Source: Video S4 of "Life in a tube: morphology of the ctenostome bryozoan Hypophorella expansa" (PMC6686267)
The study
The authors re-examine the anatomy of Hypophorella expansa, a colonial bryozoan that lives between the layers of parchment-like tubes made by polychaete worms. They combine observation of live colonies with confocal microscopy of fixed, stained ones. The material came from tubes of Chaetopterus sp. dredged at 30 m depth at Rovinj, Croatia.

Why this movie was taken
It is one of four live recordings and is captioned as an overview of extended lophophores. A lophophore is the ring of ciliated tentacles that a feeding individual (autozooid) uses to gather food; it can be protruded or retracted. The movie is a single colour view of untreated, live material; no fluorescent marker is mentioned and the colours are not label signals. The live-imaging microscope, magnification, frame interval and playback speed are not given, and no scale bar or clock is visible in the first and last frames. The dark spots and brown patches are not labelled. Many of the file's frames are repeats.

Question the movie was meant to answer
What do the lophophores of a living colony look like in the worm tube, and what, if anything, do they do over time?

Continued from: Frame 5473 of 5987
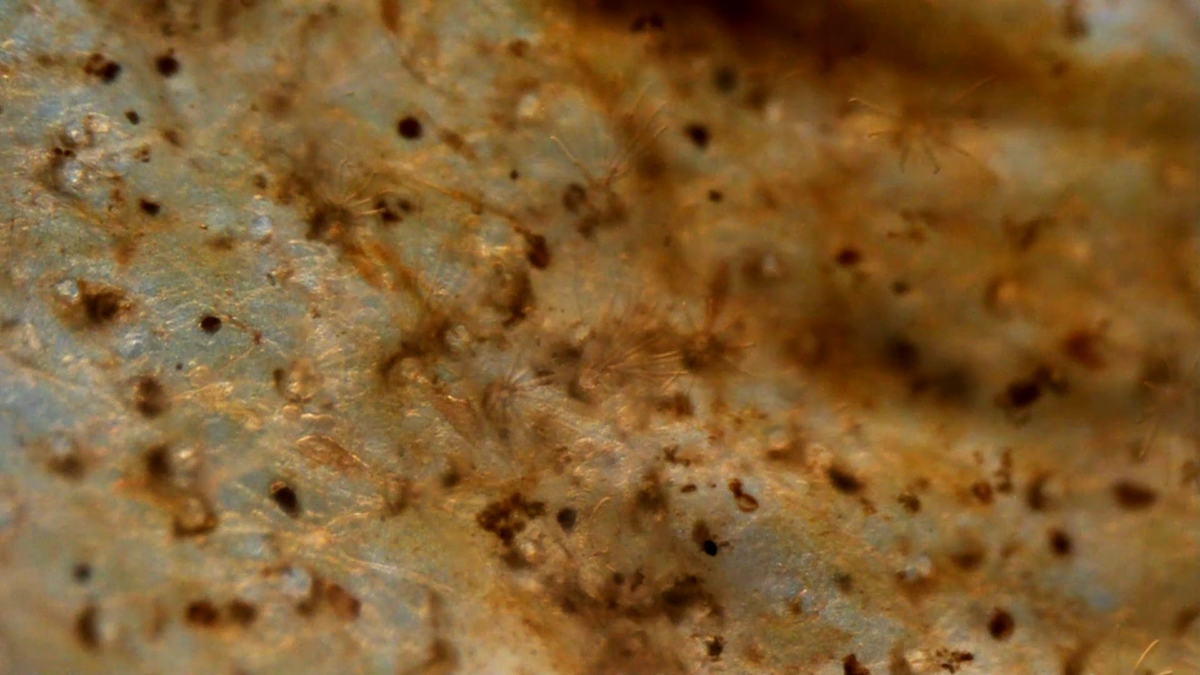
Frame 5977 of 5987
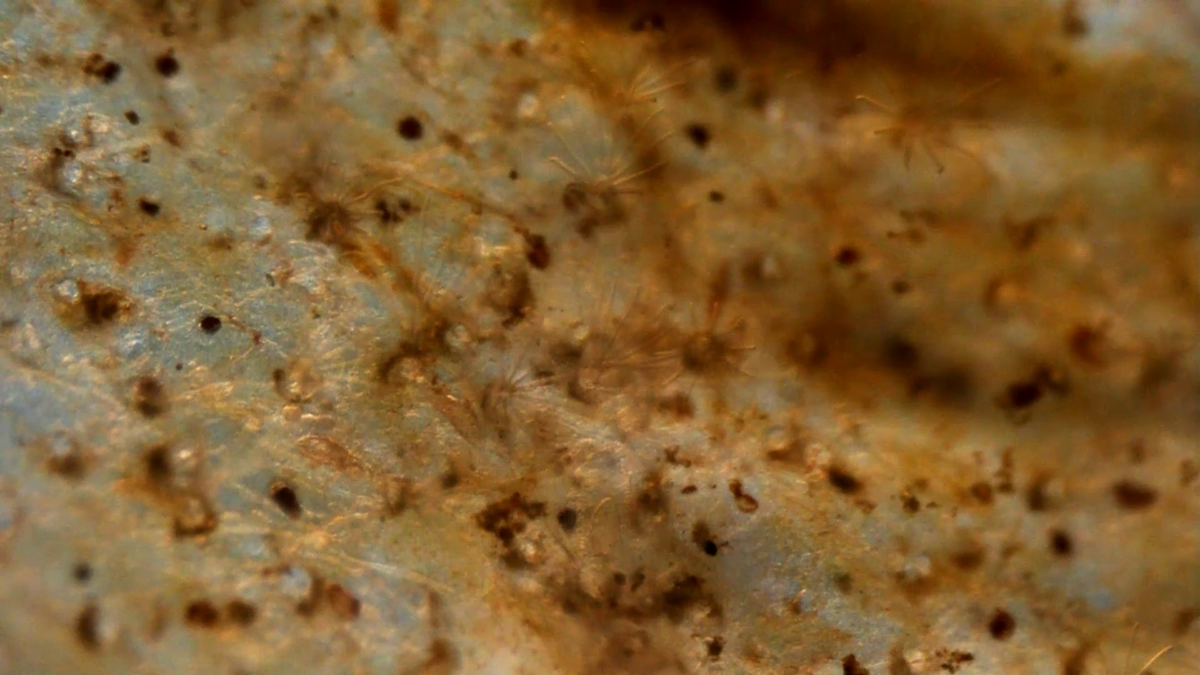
Most autozooids end the recording with their lophophores out, and no shared withdrawal occurs. The zooid beside the paired brown rings spreads from a partial spray to a broad fan fairly early and keeps it, as expected if its retractor muscle stays relaxed while fluid pressure holds. Just beyond it, more tentacles appear in the same period and persist, probably another crown everting or swinging into focus. The crown on the brownish patch loosens its sideways brush into longer, more upright tentacles, suggesting flexing on an everted crown. The bristly zooid and the one near the dark band stay extended. The zooid between the cord and the rounded brown body keeps its long, faint spray, so its recent withdrawal was brief.

One dark spot near the cord pales and then darkens while other spots stay dark. It may be an opening with something moving behind it; this species bores through tube layers with a toothed gnawing apparatus [PMC11024686].

Overall, crowns adjust, withdraw and recover individually while the tube is still, and withdraw together when it is jolted or moved. Feeding itself was never resolved.

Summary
Each autozooid probably pushes its lophophore out by raising body-fluid pressure and pulls it in with a retractor muscle, as in other ctenostomes [PMC5992719]. At least seven crowns stayed out through two changes of lighting (frames 1–253). From about 254 to 2425, zooids flexed their fans on fixed bases, and three withdrew one at a time; the isolated one went in near 2100 and came out near 2400, and the one by the brown clumps came out near 2640. Three shared withdrawals then followed sudden blurring or movement of the view. The first came in two steps: five crowns were gone by 2781 and the last two in the cluster by 2841. Five zooids were out again by 3265 and another by 3371. The second came between 3505 and 3601. The third came with the shift at about 3920–3990. Recovery was staggered each time. One zooid went in alone at about 5140 and was out again by 5241.

The view after the shift shows the same stretch of wall, turned, so zooids can be followed to the end. Frame numbers don't give real durations.

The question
The movie answers this well for posture and behaviour. Lophophores look like open fans or lopsided sprays of fine, pale tentacles, rising from ring-like bases scattered over the tube wall; frames 1, 253 and 3505 show several shapes. Over time they flex, withdraw and come out again. Eversion starts as a closed bundle or column that then splays, clearest at 2621–2641, 2971–3011, 3101–3151 and 5211–5241. Shared retraction is best seen by comparing 2751 with 2781, both sharp; one crown is caught as a closed bundle at 2831. The jolts themselves are inferred from the moving and blurring view. Ciliary beating, particle capture and the connections between zooids are unresolved, so the movie shows feeding posture, not feeding.

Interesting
1. Zooids withdrew together at disturbances but differed in how readily they did so: two outlasted the first blur by about 50 frames, and a third zooid kept a short fan at the second jolt. Different thresholds or unequal stimulation could explain this, as could signalling between zooids. I am fairly sure of the pattern and unsure of the cause. Touching one zooid while filming its neighbours at high speed, with and without cutting the stolon, would separate these.

2. The central zooid by the golden-brown clump withdrew by 2781 and did not come out until about 4371–4411, while close neighbours were back within about 200–600 frames. It may be slower to recover, or the later jolts may have kept it in. Repeating single controlled jolts on mapped zooids would tell.

3. The reddish spindle behind the central zooid shortened to a rounded mass when its crown withdrew and stretched again when it re-emerged, with pale strands appearing only while it was in. This is probably the gut folding and the packed tentacles seen through the body wall. A second spindle, lower in the colony, folded near 1000 and straightened near 2300, so it is probably another zooid's gut and not a free animal; I am moderately sure, as its crown was not seen. Higher magnification of one zooid through a cycle would test this.

